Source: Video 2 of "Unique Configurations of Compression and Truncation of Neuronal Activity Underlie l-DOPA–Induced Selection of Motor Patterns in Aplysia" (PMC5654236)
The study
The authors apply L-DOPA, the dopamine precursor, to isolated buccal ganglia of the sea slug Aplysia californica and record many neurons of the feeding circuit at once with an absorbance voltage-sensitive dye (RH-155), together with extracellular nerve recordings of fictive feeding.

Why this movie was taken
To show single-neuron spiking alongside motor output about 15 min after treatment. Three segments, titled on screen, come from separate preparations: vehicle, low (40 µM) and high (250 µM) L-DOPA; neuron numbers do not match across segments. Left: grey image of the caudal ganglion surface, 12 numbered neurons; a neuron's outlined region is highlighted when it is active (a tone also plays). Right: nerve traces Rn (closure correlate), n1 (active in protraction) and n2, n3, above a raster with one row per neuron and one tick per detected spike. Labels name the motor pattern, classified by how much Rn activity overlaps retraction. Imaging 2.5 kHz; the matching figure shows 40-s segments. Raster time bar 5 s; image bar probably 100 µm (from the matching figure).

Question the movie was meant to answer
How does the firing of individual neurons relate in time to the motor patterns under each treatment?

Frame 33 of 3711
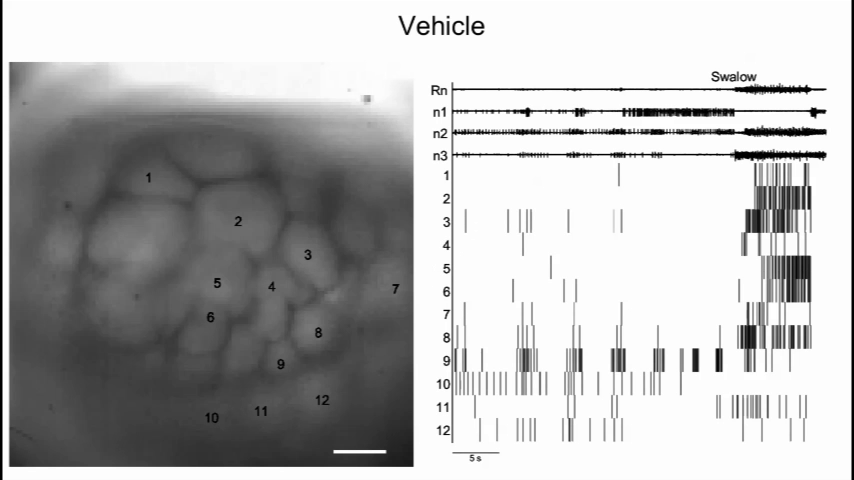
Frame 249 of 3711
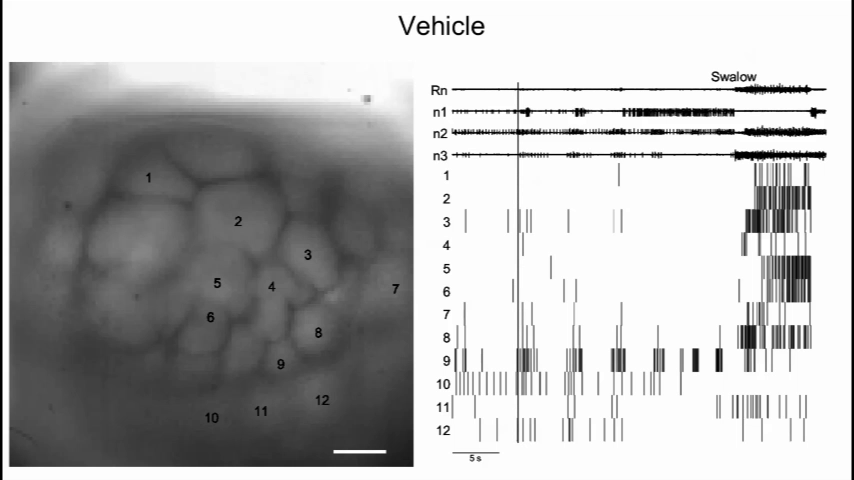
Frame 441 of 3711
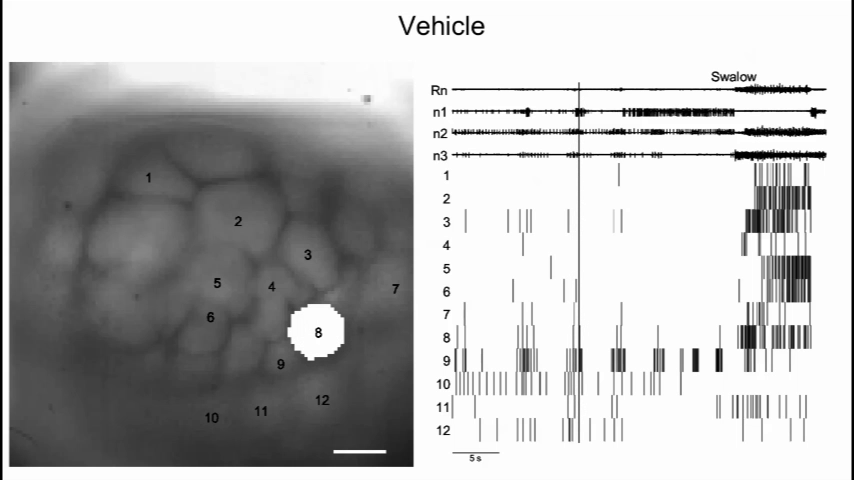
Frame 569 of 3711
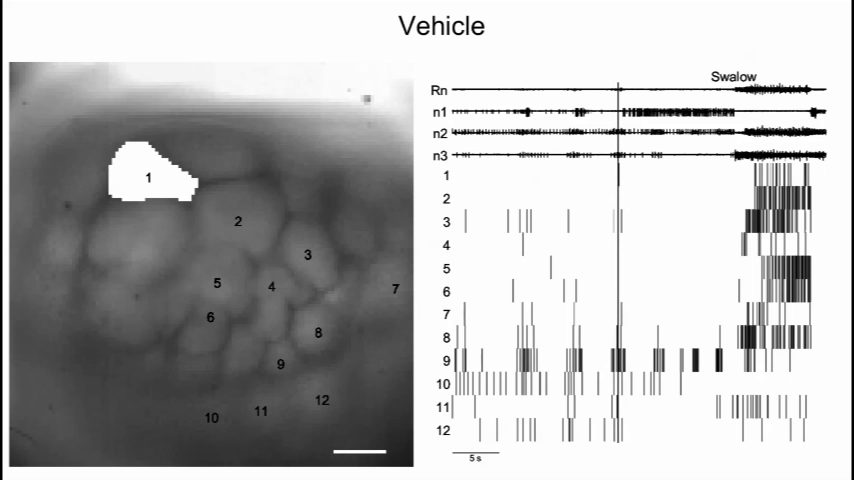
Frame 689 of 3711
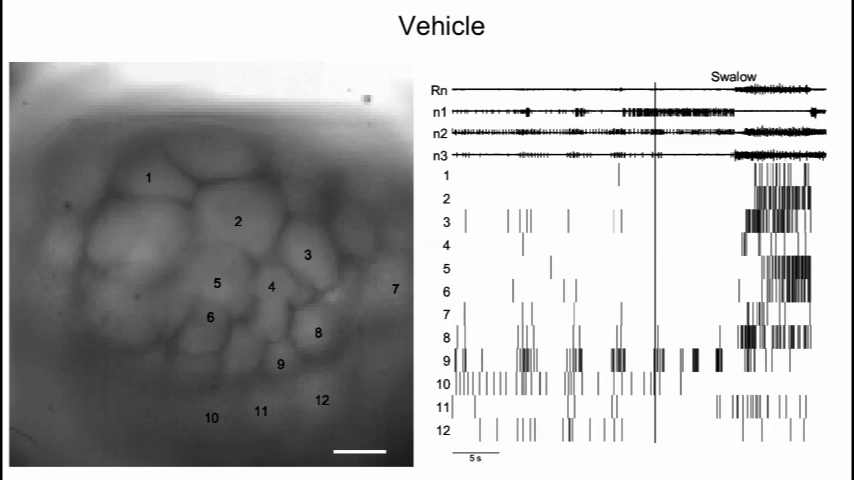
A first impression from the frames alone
Neuron 9's burst rhythm seems to speed up through the whole run-up, starting well before protraction. The notes describe bursts about 5 s apart that become faster during protraction. Read across the whole raster, burst onsets look spaced by roughly 7, 5.5, 4.5 and 4 s, then by shorter intervals, so the speeding up already appears during idling and crosses protraction onset without resetting. If real, a slow ramp of excitation, or a pacemaker nearing threshold, may precede the pattern by about 20 s, and protraction could be one step along it. The alternative is chance drift of an unrelated rhythm. A weak pair of spikes around 24 s breaks a smooth trend, and there is only one pattern.

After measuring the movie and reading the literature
Pre-feeding bursts quicken slightly in one record
Before the one feeding-like pattern in this sea-slug recording, a nerve cell's bursts came slightly closer together (5.3 then 4.8 seconds), but two intervals in one preparation cannot show a build-up toward the pattern, and part or most of the change is the bursts themselves getting shorter.

Before the fictive swallow in the vehicle preparation, neuron 9 fires repeated bursts. Does this rhythm ramp up toward the motor pattern? The tests that would decide, alignment over many patterns and intracellular recording, cannot be run on this movie: there is one neuron, one preparation and one pattern.

What is seen is modest. Burst onsets at 6.8, 12.1, 16.9 and 21.4 s give periods of 5.3, 4.8 and 4.5 s, followed by 2.9, 1.3 and 2.5 s. Pixel error does not explain the order, nerve n3 gives 5.0, 4.7 and 4.4 s, and the highlight flashes and Figure 3B1 agree. But the first '7 s' interval is not there: the record opens with scattered ticks, and a group at 3.1 s interrupts it. n1 begins protraction firing at 18.1 s, so only two full periods precede it. Two numbers fall in order half the time by chance.

Why the periods shorten is not settled. Measured from first to last tick, bursts shrink from 2.3 to 1.6 s while silences stay at 2.98, 2.98 and 2.87 s. Measured by the central 80% of each burst, silences fall as well and account for half the change. Bursts on n3 do not shorten in order. The sharp drop in silence also comes one cycle after protraction has begun, not at its onset, so I withdraw a clean switch at protraction. A smooth ramp is neither shown nor excluded; drift, or an after-effect of the nerve 2 stimulus given just before recording, is sufficient.

The rhythm is not private to neuron 9, since n3 shares it. Among nine other neurons only 3 and 8 concentrate their idle spikes in the episodes at an uncorrected 0.05, and none after correction. All 3 of 3 full bursts before protraction are followed about 1 s later by n1 firing lasting 0.5, 1.1 and finally 12 s, the last being the protraction. Including the small early groups it is 3 of 6. Abortive starts are an attractive but untested reading.

The paper plots this segment in Figures 1B1 and 3B1; the text read does not discuss the idle bursts, and no figure plots their intervals. The nearest work, on B63, already derives patterns from an idle oscillation, at 58 s or longer and with a period insensitive to holding potential, and bursting ahead of protraction is known. What remains new is a small drift in one record.

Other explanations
1. Smooth excitation ramp or pacemaker nearing threshold (first reader). FOR: periods fall in order across protraction onset; with the central-80% definition silences fall before onset too (3.51, 3.30 s); protraction onset itself causes no immediate jump (the next silence is 2.87 s). AGAINST: only 2 clean periods; first-to-last-tick silences are flat (2.98, 2.98 s). About 25%, not excluded.

2. Step to a faster rhythm at protraction (my earlier preference, now lowered). FOR: for silences a step after the third fits better than a line (residual SS 0.46 vs 1.29). AGAINST: that silence lies after n1 onset, so the step is one cycle late (at least 4 s); step position was chosen after looking; for periods the advantage is slight (1.76 vs 2.34), and a step placed one cycle earlier, after the second period, fits worse than the line (5.40). About 35%.

3. Chance drift of the idle rhythm, about 40% for the pre-protraction part; compatible with 2.

4. After-effect of the 15 s, 10 Hz nerve 2 stimulus given just before each 2 min recording. Delay to this segment unknown; untested; about 25%, overlapping with 3.

5. Digitising, playback or detection artefact. Cursor speed is constant, and Fig. 3B1, n3 and flashes agree. About 5% for the periods; 30% for the exact burst/silence split.

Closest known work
Nearest: PMC8263059 (opened). Same: an idle oscillation in B63, some cycles of which trigger a pattern. Differs: periods 58 and 146 s, not about 5 s; its period is insensitive to holding potential; no interval trend in passages read. What is left as new: only the roughly 5 s idle bursts and their small drift, n = 1.

PMC10288323 (opened): B63 oscillation (42 s example) and plateau are separate mechanisms.

PMC3405415 (opened): review; B63, B30, B65 burst before protraction with variable order. Anticipatory bursting is therefore known.

PMC3052382 (opened): B31/B32 depolarise before and through protraction. Build-up is therefore known.

PMC3398049 (search abstract only): variable participation in Tritonia swim programs; method relative.

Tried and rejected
1. My first draft claimed a constant 3 s silence and a switch at protraction. Withdrawn: the split changes with burst definition and the third silence lies after n1 onset.
2. My first draft claimed that neurons 3, 7, 8, 10, 12 and others join. Narrowed: in a circular-shift test over 2-18.6 s only 2 of 9 neurons (3 and 8) pass 0.05 uncorrected (both 0.045); 10 is 0.051, 12 0.071, 7 0.083, 11 0.147, 1 and 4 0.38, 6 0.71; none survives correction for nine tests. Three evenly spaced episodes make this test weak. Neurons 7 and 8 have all their ticks inside (about 4 and 9 ticks).
3. '7 s' first interval: rejected.
4. First flash check used wrong pixels (r about -0.1); corrected in a check.
5. Ink tick counts (about 12, 9, 11, 8) are lower bounds, so no rate claim.
6. A joining rule of 0.2 s breaks bursts into pieces; rules from 0.25 s agree.
7. Fig. 2B is another preparation, too coarse to measure.
8. Searches gave no paper on this interval trend; open papers only.

